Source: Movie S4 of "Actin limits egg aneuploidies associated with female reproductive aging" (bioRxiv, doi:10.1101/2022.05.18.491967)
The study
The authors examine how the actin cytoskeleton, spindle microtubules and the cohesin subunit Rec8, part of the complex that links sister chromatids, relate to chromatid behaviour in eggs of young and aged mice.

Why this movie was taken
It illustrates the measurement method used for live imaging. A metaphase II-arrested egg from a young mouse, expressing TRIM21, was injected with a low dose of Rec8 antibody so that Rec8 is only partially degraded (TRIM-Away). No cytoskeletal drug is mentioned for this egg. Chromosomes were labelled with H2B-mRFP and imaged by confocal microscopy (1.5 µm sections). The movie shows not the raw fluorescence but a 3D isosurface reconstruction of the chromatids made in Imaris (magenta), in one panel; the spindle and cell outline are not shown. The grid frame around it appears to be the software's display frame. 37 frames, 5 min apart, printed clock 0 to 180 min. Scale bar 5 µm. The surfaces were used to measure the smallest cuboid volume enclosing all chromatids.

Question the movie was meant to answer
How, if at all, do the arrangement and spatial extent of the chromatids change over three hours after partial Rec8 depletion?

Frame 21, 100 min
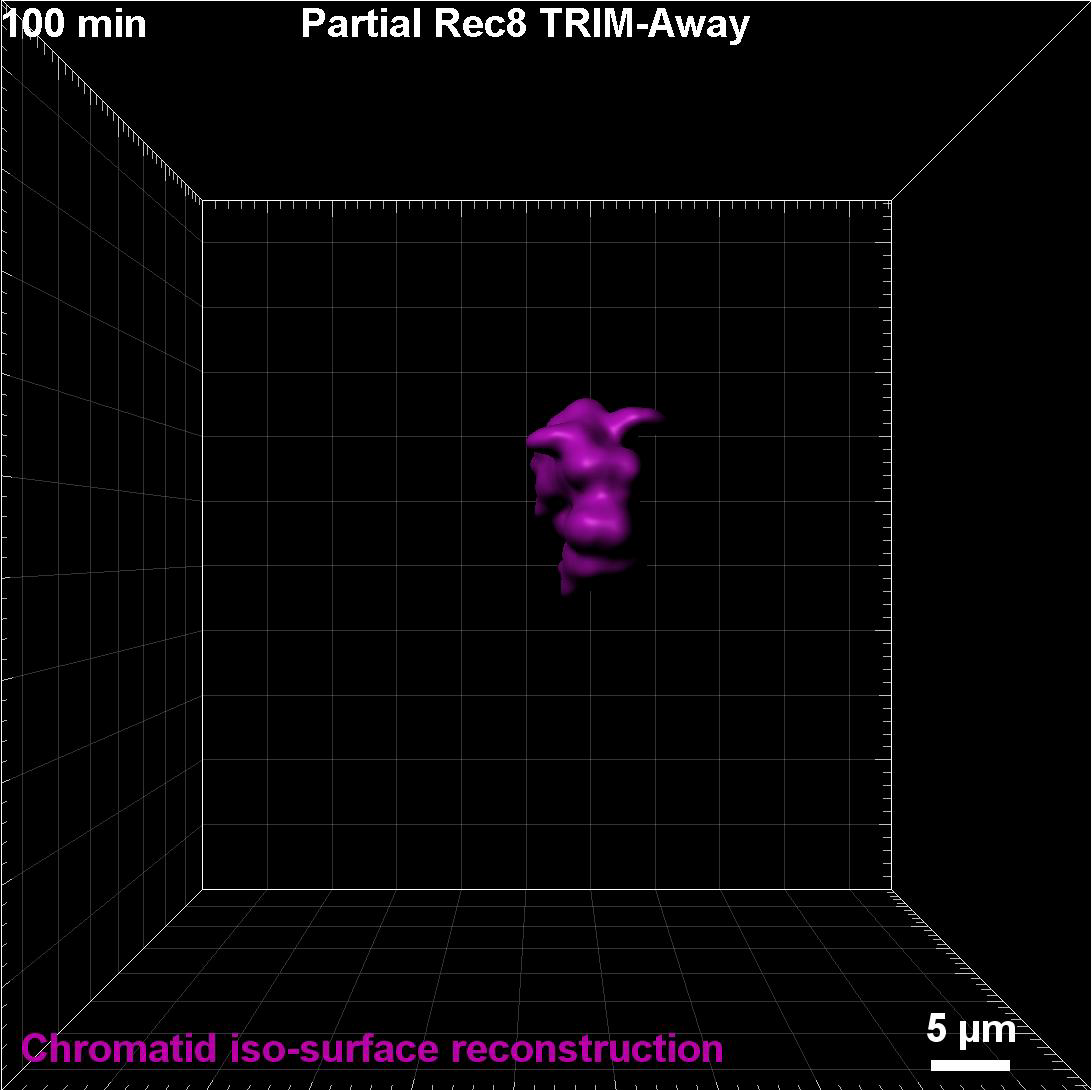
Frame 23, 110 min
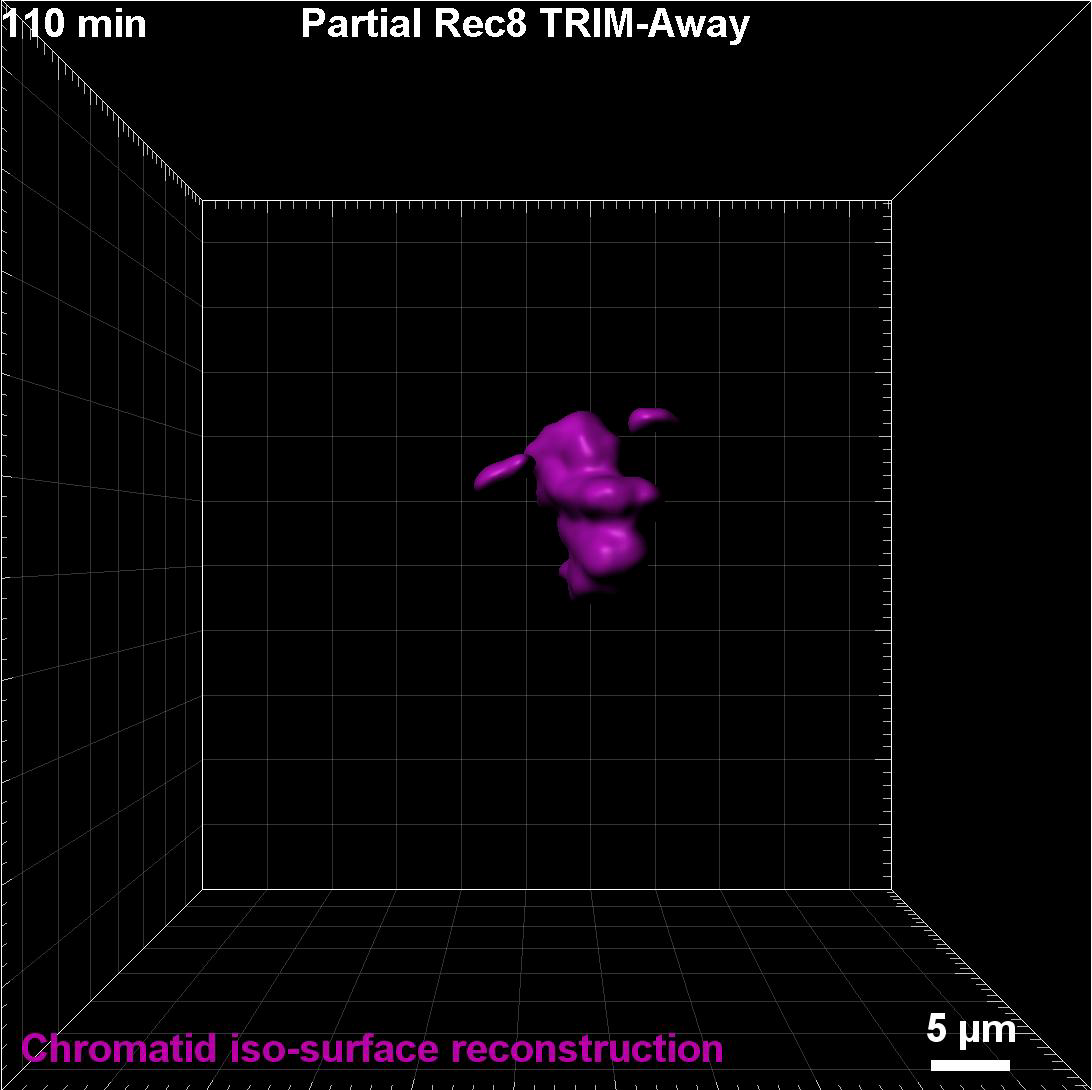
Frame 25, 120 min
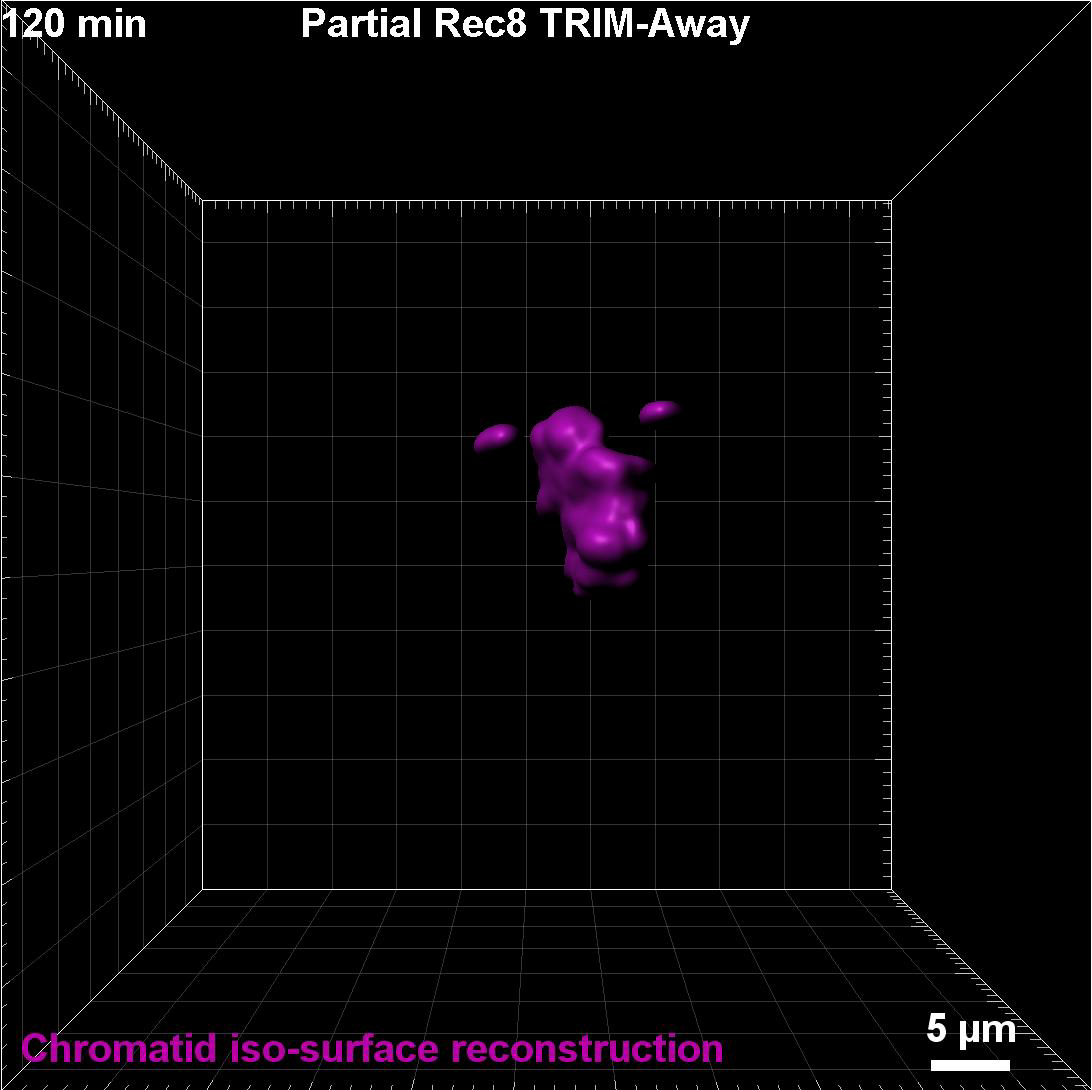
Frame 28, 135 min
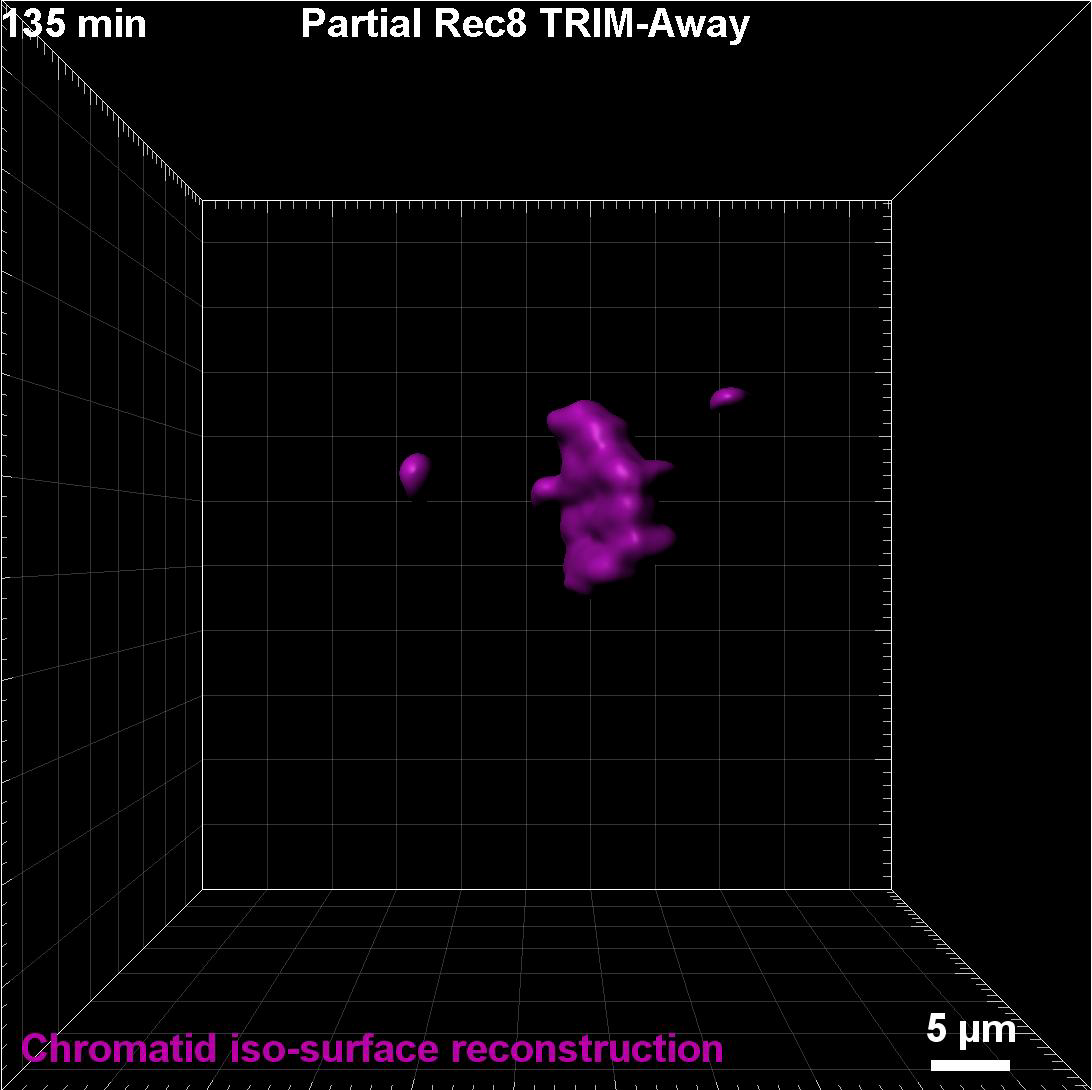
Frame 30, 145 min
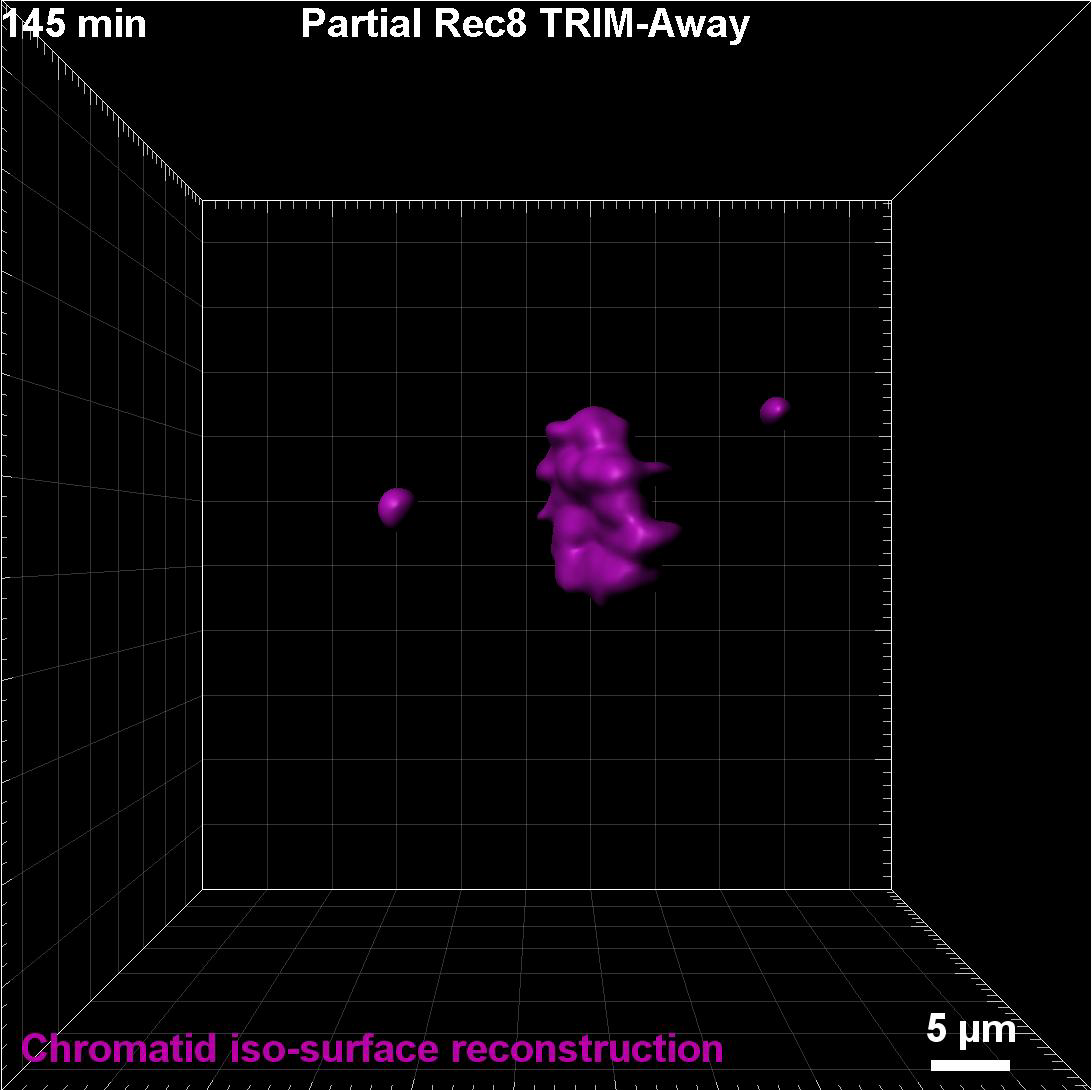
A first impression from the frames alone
Two escapees hover together, then start their poleward run in the same 5 min interval. Frames: both bodies leave the cap within about 5 min. Their outer ends stay about 13-14 µm apart from 110 to 125 min, then the span jumps to about 18 and 22.5 µm by 130 and 135 min, with both bodies moving out from the plate. Two unrelated chromatids would not be expected to wait and then start together. Inference: they may be sisters joined until about 125 min by a link too thin for H2B or the surface threshold, such as residual cohesin, catenated DNA or stretched pericentromere. Its failure would release both at once. A shared change in spindle force, or separation first hidden in depth, could also do it. If the link is real, losing visible contact is not the same as losing cohesion.

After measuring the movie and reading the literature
Two chromatids pause, then leave together
In one mouse egg with weakened chromosome glue, two pieces on opposite sides of the chromosome plate stay about the same distance apart for three frames and then move outward within the same 5 minutes, but whether a hidden thread held them was not tested and the pause was not seen in four other eggs.

What could not be tested comes first. Nothing here shows whether the two bodies are sisters, whether a link joined them, or what the spindle did, and the pause was not found in any of four other eggs.

What is seen is one event in one egg. Two bodies emerge on opposite sides of one end of the plate by 100-105 min, stand apart from it at 115-125 min, then run outward. The raw movie S3 of the same egg shows them too. Their projected distance is 9.3, 8.9 and 8.7 µm in the pause, then 12.7, 17.5 and 18.8 µm. With 18 choices of threshold and plate region, the left body passes its furthest paused position by 1.4-1.9 µm at 130 min and the right by 0.8-1.5 µm, growing to 2.9-3.5 µm at 135. The right body's first step is about the size of its wobble, so the shared interval is likely rather than certain.

Depth was estimated by combining the flat S3 with the perspective S4. Point estimates keep the plateau (11.3, 12.2, 10.9, then 15.8 and 20.3 µm). A pessimistic error simulation is much less tight, with a probability of 0.75 that the distance has exceeded every paused value by 130 min and 0.96 by 135. Hidden depth is less likely but not excluded.

Cause is inference. The plate widens from 135 min and a third body later leaves, which suits a general loosening. Against that, the plate was as wide at 0-15 and 30 min without a run. A failing link fits the plateau but no bridge was seen, and it would be hidden by the plate. Coincidence is a serious rival with only three paused frames.

Other eggs are mixed. Departure on both sides within one interval appears in two of four. In S6 a pair goes out to about 21 µm and returns together; in S14 a pair leaves together but returns one at a time. In S7 the two leave and return at different times, and in S5 one leaves with no visible partner.

The paper prints this egg at 125 and 150 min, either side of the onset, and a joint out-and-back pair. I found no analysis of pair timing. Partner coupling is known in crane-fly anaphase and delayed release in yeast. Next: measure paired onset and sister distance in the authors' existing stacks, with shuffled pairs as the null.

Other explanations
(a) Failure of a thin residual link, about 20%. For: constant 2D distance then near-symmetric release. Against: no bridge seen, though any link would cross the bright plate; left-gap signal of 70-80 in the pause against 62-66 later is explained by blur; pause not found in 0 of 4 other eggs; in S6 a pair goes out and comes back together (about 12, 19, 21, 14 µm at 155-170 min, merged at 175), so joint movement does not need one-way release. That S6 return could instead fit a surviving elastic link or a shared force; untested.
(b) Coincidence, about 30%. With a three-frame pause, two unrelated onsets would share an interval perhaps one time in three or four (rough inference, no null run), and the right onset is only 0.8-1.5 µm above its paused maximum. Pairs act separately elsewhere: in S7 the right is out at 10 min, the left at 15, and the left is back by 25 while the right stays out; in S14 a pair leaves together at 70 but returns one at a time; in S5 a body leaves at 40 min with no visible partner.
(c) Separation partly hidden in depth during the pause, about 10%: point estimates are against it, but the simulated error does not exclude it.
(d) Rendering or threshold artefact, about 2%: contradicted by S3.
(e) Other, about 3%.

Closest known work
Nearest: PMC9858517 (opened, passages), the published version of this study: same experiment, separation and realignment of chromatids, single chromatids repositioned to opposite sides. Left as new: only the paired timing, a three-frame pause and a run in the same interval, in one egg.
PMC12618256 (opened, passages): REC8 depletion in mouse eggs, separation rises sharply below about 50% REC8. Same biology per egg; no pair timing found.
PMC7405647 (opened, passages): elastic tethers coordinate partner chromosomes in crane-fly anaphase I; cutting the arms uncouples them. Same idea, other cell and stage, with the direct test missing here.
PMC2938479 (opened, passages): residual cohesion delays sister separation in yeast anaphase, with stretching and recoil.
PMC3338505, PMC4686863, PMC3240746 (abstracts only): ultrafine bridges and catenation as links between sisters.

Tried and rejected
Threshold artefact: rejected in raw S3. Hidden depth: made less likely by the two-view estimate but not rejected after error simulation. Plate widening as proof of a shared force change: weakened, because equal width occurs at 0-15 and 30 min. Gap signal as a bridge: uninformative. Correlated wobble of the pair as tether evidence: not used, three frames and shared plate-line error. Synchrony as a rule: fails in 2 of 4 other eggs. S9 could not be opened, limit reached.

